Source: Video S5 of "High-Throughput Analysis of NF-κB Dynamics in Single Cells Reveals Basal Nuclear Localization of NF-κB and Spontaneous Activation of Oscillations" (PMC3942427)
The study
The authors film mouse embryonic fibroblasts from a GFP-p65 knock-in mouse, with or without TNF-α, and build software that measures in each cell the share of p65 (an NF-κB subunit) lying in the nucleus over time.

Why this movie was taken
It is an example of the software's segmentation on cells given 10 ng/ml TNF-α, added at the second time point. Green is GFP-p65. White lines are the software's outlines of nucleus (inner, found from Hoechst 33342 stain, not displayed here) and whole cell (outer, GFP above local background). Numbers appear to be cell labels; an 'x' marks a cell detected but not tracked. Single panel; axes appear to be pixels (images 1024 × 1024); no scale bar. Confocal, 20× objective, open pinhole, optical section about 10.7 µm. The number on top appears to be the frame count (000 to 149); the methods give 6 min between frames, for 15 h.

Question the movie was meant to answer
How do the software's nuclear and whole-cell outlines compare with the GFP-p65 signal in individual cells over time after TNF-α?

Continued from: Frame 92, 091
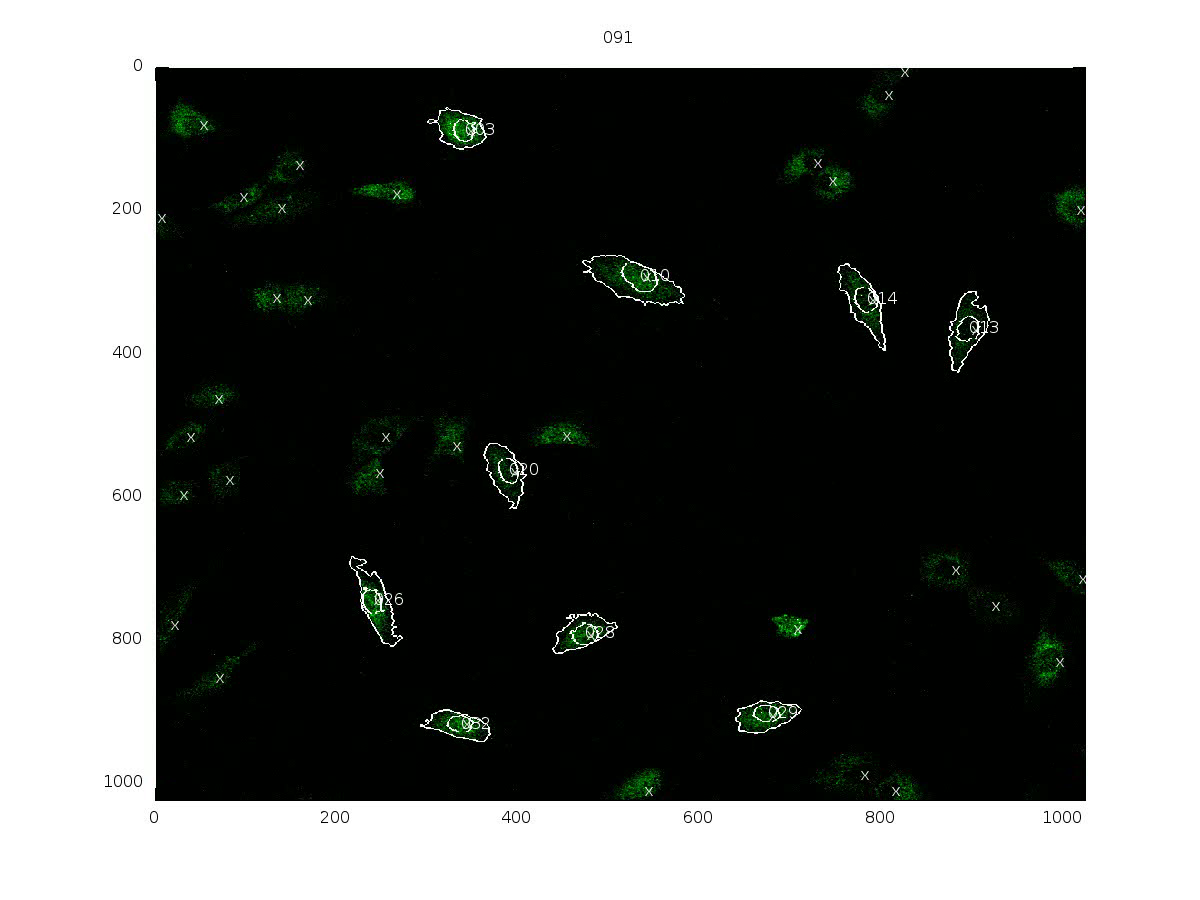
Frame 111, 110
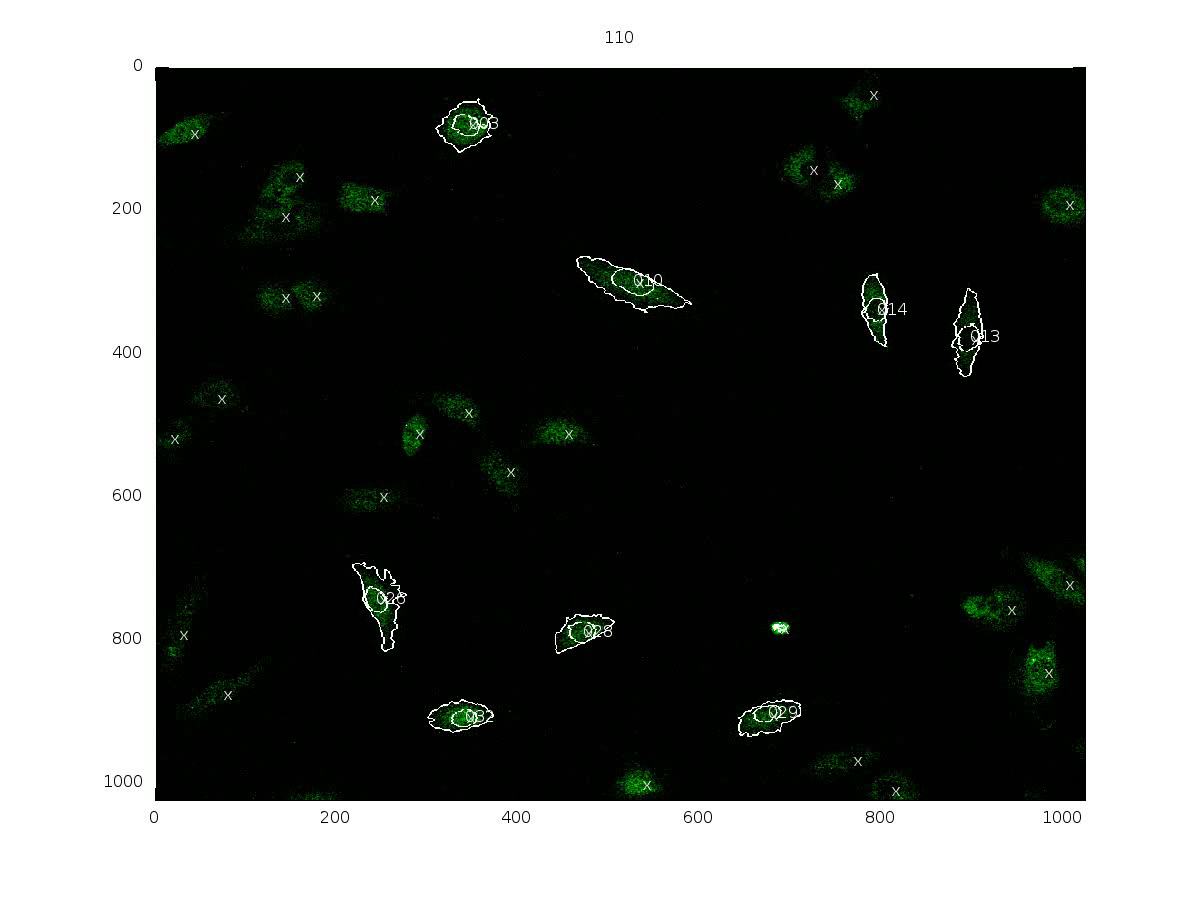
Cell 027 is probably dying. Since 091 it has neither re-spread nor split in two: bright specks come off it by 097, it shrinks further by 100, and by 104 it is a tiny, intensely bright body that persists through 110. This makes mitotic rounding or a simple retraction unlikely. Apoptosis with blebbing is the likeliest reading, though no death marker is shown. Its brightness probably reflects condensed GFP-p65, perhaps with autofluorescence, and says nothing about p65 activity. In other work, NF-κB target genes usually protect cells from TNF-α killing, so a lone death may mean protection failed in that cell, or may be unrelated to TNF-α.

The other fibroblasts show no shared pulse between nominally 9.1 and 11 hours, but 026 strengthens its nuclear p65, to about 3 times its cytoplasm around 095 to 105, a solitary late re-entry. Cell 028 keeps some central p65, while several untracked cells keep dark nuclei ringed by cytoplasmic signal. One of these, near 020, still shows a dark nucleus at 108, then contracts into a compact, brighter body by 110; division, retraction or death are all possible. Cell 020 loses tracking but stays spread.

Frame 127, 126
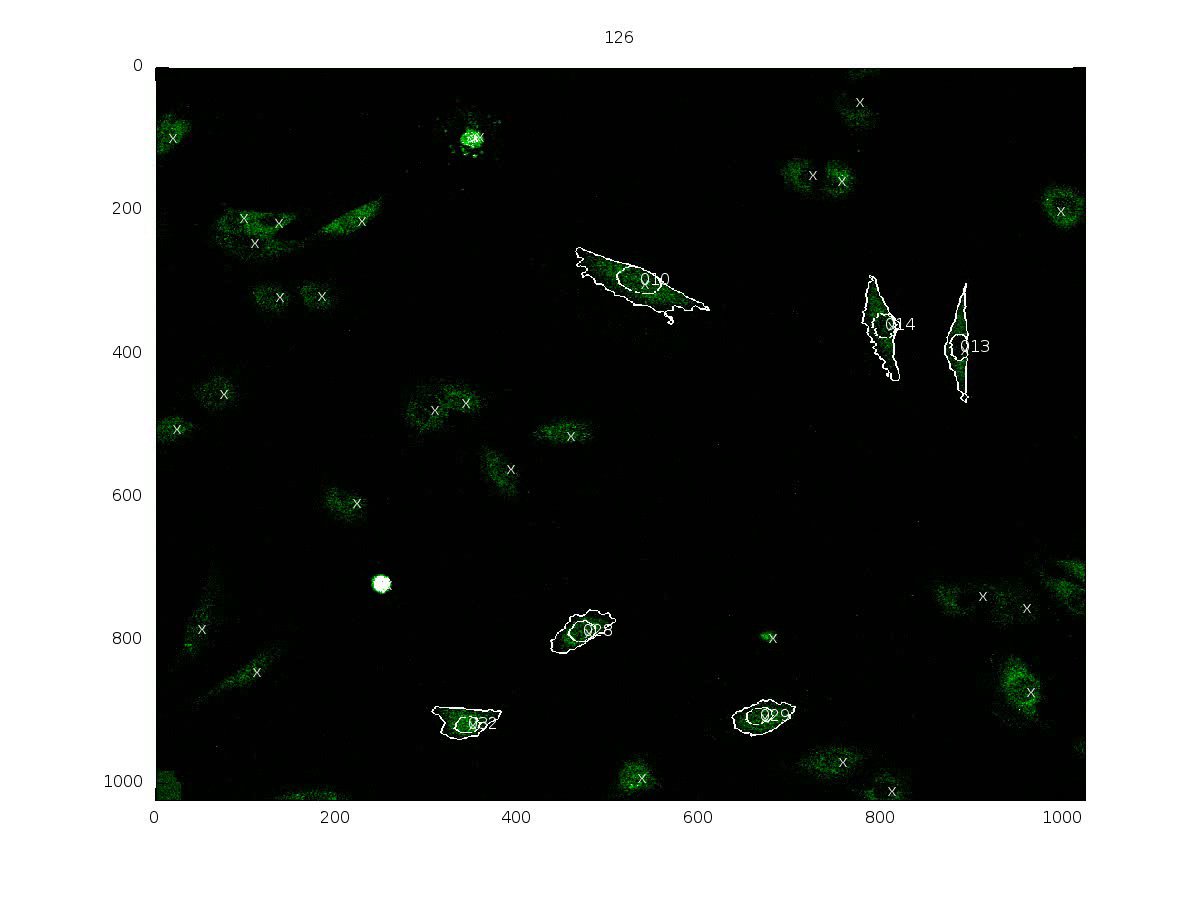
Two more fibroblasts are probably dying. Cells 003 and 026 are still spread and tracked at 116, but both are compact and bright by 117, one nominal 6-minute interval later. Cell 003 becomes irregular from 120 and by 126 is a small body ringed by bright specks, resembling apoptotic blebbing and fragmentation. Cell 026 stretches irregularly at 121 to 122, then condenses by 123 into a very bright round body with no visible fragments; its irregular shape and small final size favour death over mitosis, but less firmly. Neither had a dark nucleus beforehand: 026 held clear nuclear excess and 003 was even to slightly nuclear. The remnant of 027 loses most of its signal between 119 and 121, as expected if its membrane fails and GFP-p65 escapes.

Death is therefore no longer a lone event. In other work on GFP-p65 knock-in fibroblasts, death rose with TNF-α dose whether or not cells were dyed and UV-imaged, and unstimulated cells showed almost none until 10 to 12 hours (PMC4798970). TNF-α killing is thus the likelier cause, though light or Hoechst toxicity is not excluded here.

The compact cell near 020 instead re-spreads beside its neighbour by 118, around a dark nucleus, so it had only retracted. Among survivors there is still no shared pulse: several untracked cells keep p65 around dark nuclei.

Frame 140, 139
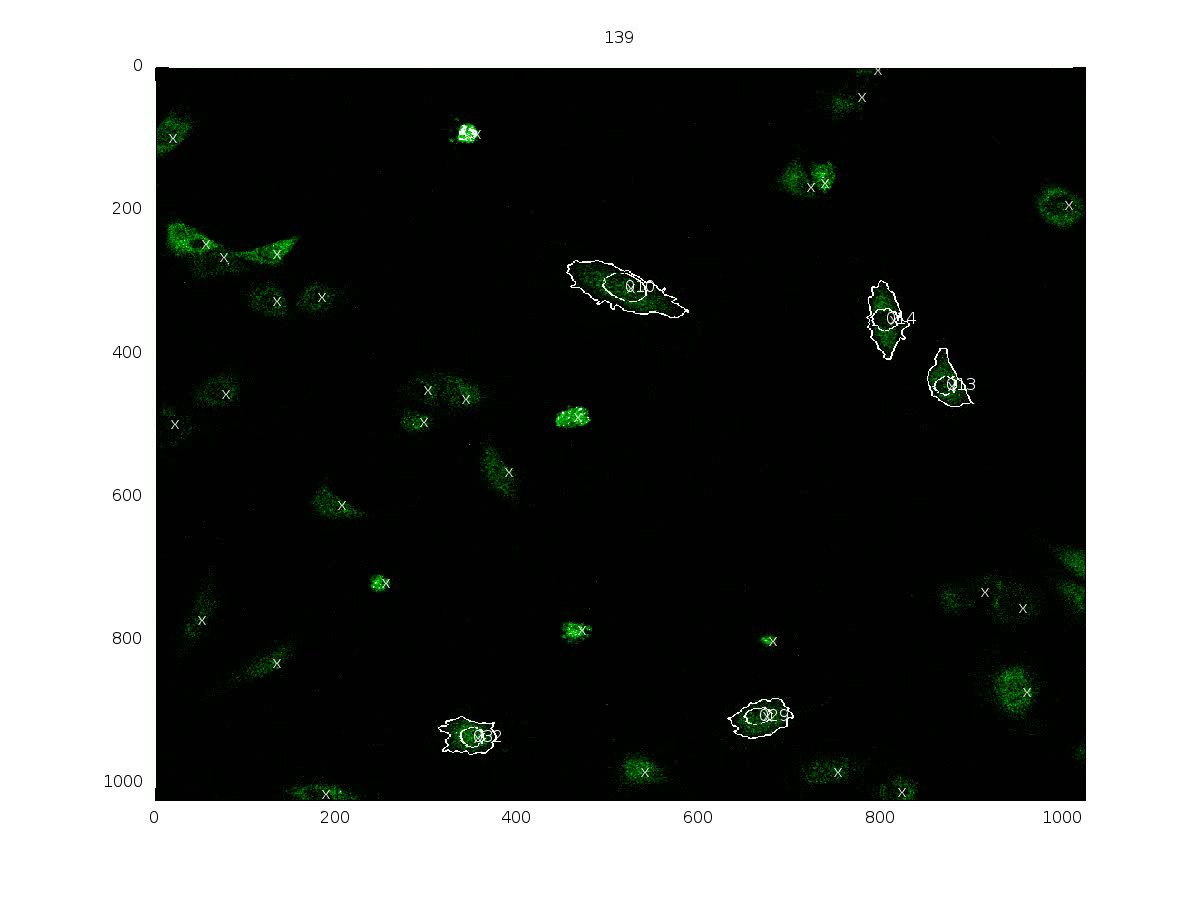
Death is spreading through the culture. Cell 028 is still spread and tracked at 131, but by 132, nominally 6 minutes later, it is a compact, bright, round body, and it shrinks further without re-spreading, so it is probably dying. The untracked cell that was 017, between 010 and 028, contracts into a grainy, bright body between 137 and 138, too recently to call. One of 005's probable daughters rounds up and brightens between 138 and 139, also too recently to call.

The condensed body of 026 stays intense through 132, turns irregular at 133, then loses nearly half its signal by 134. That rules out mitosis and suggests its membrane finally ruptured and released GFP-p65, as in secondary necrosis.

Cell 028 had kept central p65 for hours, as 026 had before its death, so nuclear p65 alone does not mark survivors here: 013 and 014 live on with dark nuclei.

Contraction is not always fatal: 013 shortens at 128 but stays broad and tracked, and an untracked upper-left cell, probably 008, draws into a compact body at 127 and is spreading again by 128 to 130. Survivors show no shared pulse, and another upper-left cell keeps p65 around a dark nucleus.

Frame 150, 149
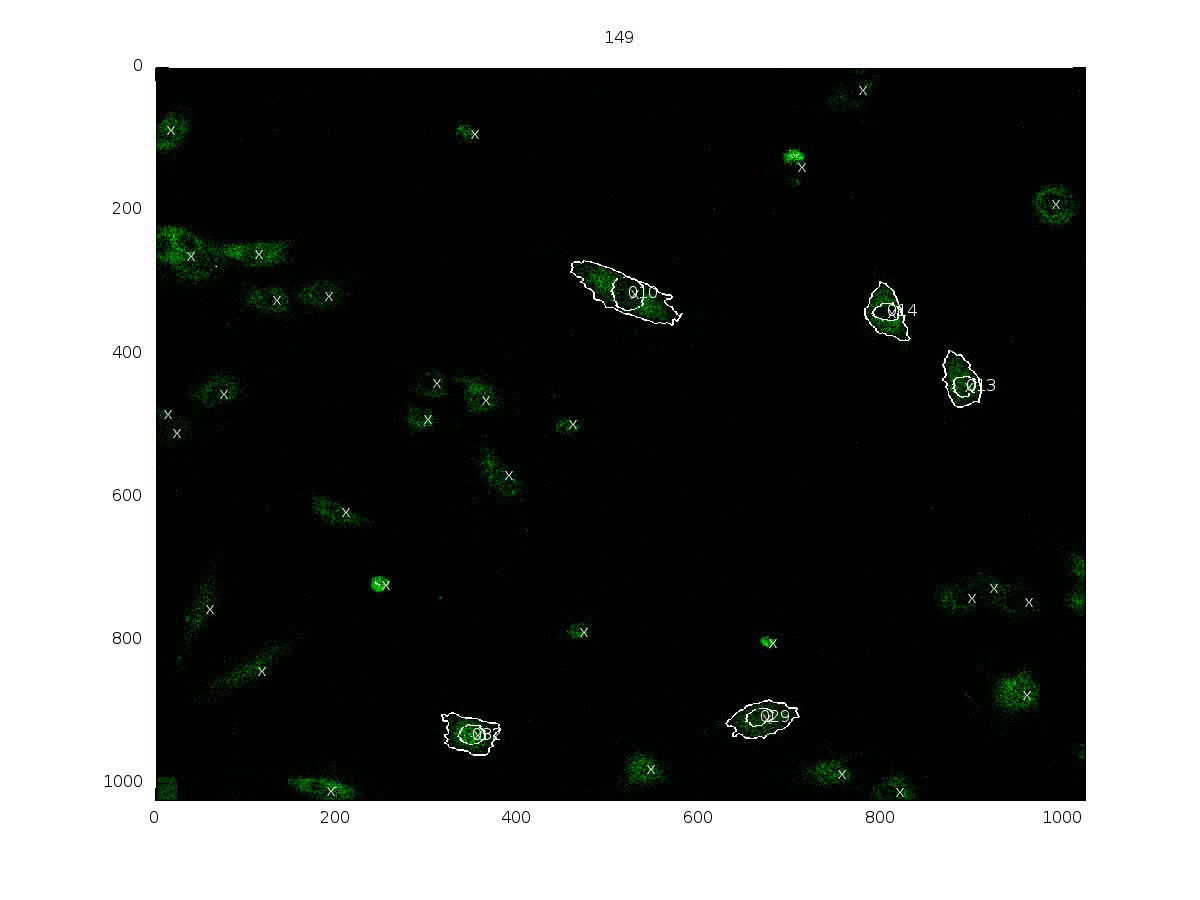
Several dying fibroblasts are probably rupturing and losing their GFP-p65. The grainy former 017 is now clear: it sheds bright specks by 140 to 141, stays compact through 146, then fades almost completely by 148, nominally about an hour from contraction to loss. Cell 028 also sheds specks from 139 and fades abruptly between 147 and 148, and the condensed remnant of 003, beyond 010, fades between 144 and 145, nearly three hours after it contracted. Nearby spread cells keep their signal, so leakage after membrane failure fits better than bleaching.

The two probable daughters of 005 go nearly together: the first, already rounded at 139, is joined by the second by 142. Both turn irregular at 144 to 146 and are compact and bright at 147; one nearly vanishes by 149, making death likelier than division, although a rounded cell could lift out of the section.

Among survivors, 010 shifts: its nucleus becomes darker than its cytoplasm, suggesting IκB-driven retention now outweighs import, while 032 keeps central p65. After nominally 14.9 hours, neighbours still share no pulse. Only five cells remain tracked, so late nuclear shares over-represent survivors.

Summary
NF-κB works here as a switch that moves: TNF-α sends p65 into the nucleus, and its target genes then help push it out. At 000 the fibroblasts hold GFP-p65 in the cytoplasm around dark nuclei. TNF-α is added at the next time point, and by 002 many nuclei have filled at the cytoplasm's expense. Nuclear p65 peaks around 004–006 (20–30 min nominal) and falls more slowly, with much of it back in the cytoplasm by 011–014. Known IκBα loss and resynthesis would explain this, though neither was imaged.

Several cells then run a second, looser pulse: 003, 020, 026 and 029 empty their nuclei at about 012–018 and refill them by 018–028, while 005, 027, 028 and 032 never empty. Later changes are solitary: 003 is nuclear-dark from 056 to about 075, then even; 026 re-enters around 095–105; 010 turns nuclear-dark late. Cell 005 divides at 060 and a lower-edge cell at 055. From 091 cells condense or fragment, probably dying: 027 (091), 003 and 026 (117), 028 (132), former 017 (138) and, less surely, both daughters of 005 (139–142). Most then fade abruptly, suggesting rupture, although small remnants of 026 and 027 persist at 149.

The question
Partly answered. In tracked cells the inner outline coincides with the p65-poor nucleus at 000, the bright nucleus at 002, and again the dark then refilled nucleus of 026 and 029 at 012–028, so it follows the nucleus whichever way p65 is distributed. The outer outline follows visible GFP-p65 as cells spread, shorten or migrate (014, 075–110). It is least reliable in dim, thin cells such as 013 and 031, whose processes cross the detection threshold. Tracking falls from about 28 cells at 000 to 14, 11, 8 and 5 at 028, 075, 110 and 149; early losses are mostly of living cells, but the last three (003, 026, 028) are deaths. Hoechst is not displayed, so nuclear accuracy cannot be checked independently.

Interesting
1. Sister cells may die together. The two daughters of 005 stay side by side from 060 and contract nominally about 18 minutes apart (139, 142), suggesting inherited levels of death or survival proteins, or a shared local cause. In other work with the death ligand TRAIL, newly born sisters die at closely matched times (PMC4461398). Low to moderate confidence: one pair, never outlined. But unrelated 003 and 026 also contract in the same interval, so coincidence is possible. Test by lineage tracking with a caspase reporter, comparing sisters with unrelated neighbours.

2. Death comes late, after about 9 h, and the labelled cells that die (027, 028, 026, 003) held p65 in the nucleus or evenly just before, while nuclear-dark 013 and 014 survive. Nuclear p65 at one moment thus does not guarantee protection; target-gene output may matter more. Death is fairly certain. TNF-α is its likelier cause: a companion film of Hoechst-stained cells with no shared p65 entry keeps about 53 nuclei for 15 h, and death in these knock-in cells was TNF-α dose-dependent, independent of imaging (PMC4798970). Test with caspase or RIPK1 inhibitors, matched unstimulated fields and a target-gene reporter.

3. Some cells pulse twice while others hold p65 in the nucleus without emptying it, in the same TNF-α. Asynchrony after the first peak is known in these cells (PMC4798970); the split may reflect differing IKK activity or IκBα resynthesis. The difference is fairly clear, though cell thickness contributes in 032. Test by co-imaging IκBα and p65 with a volume marker, and by blocking IKK late.

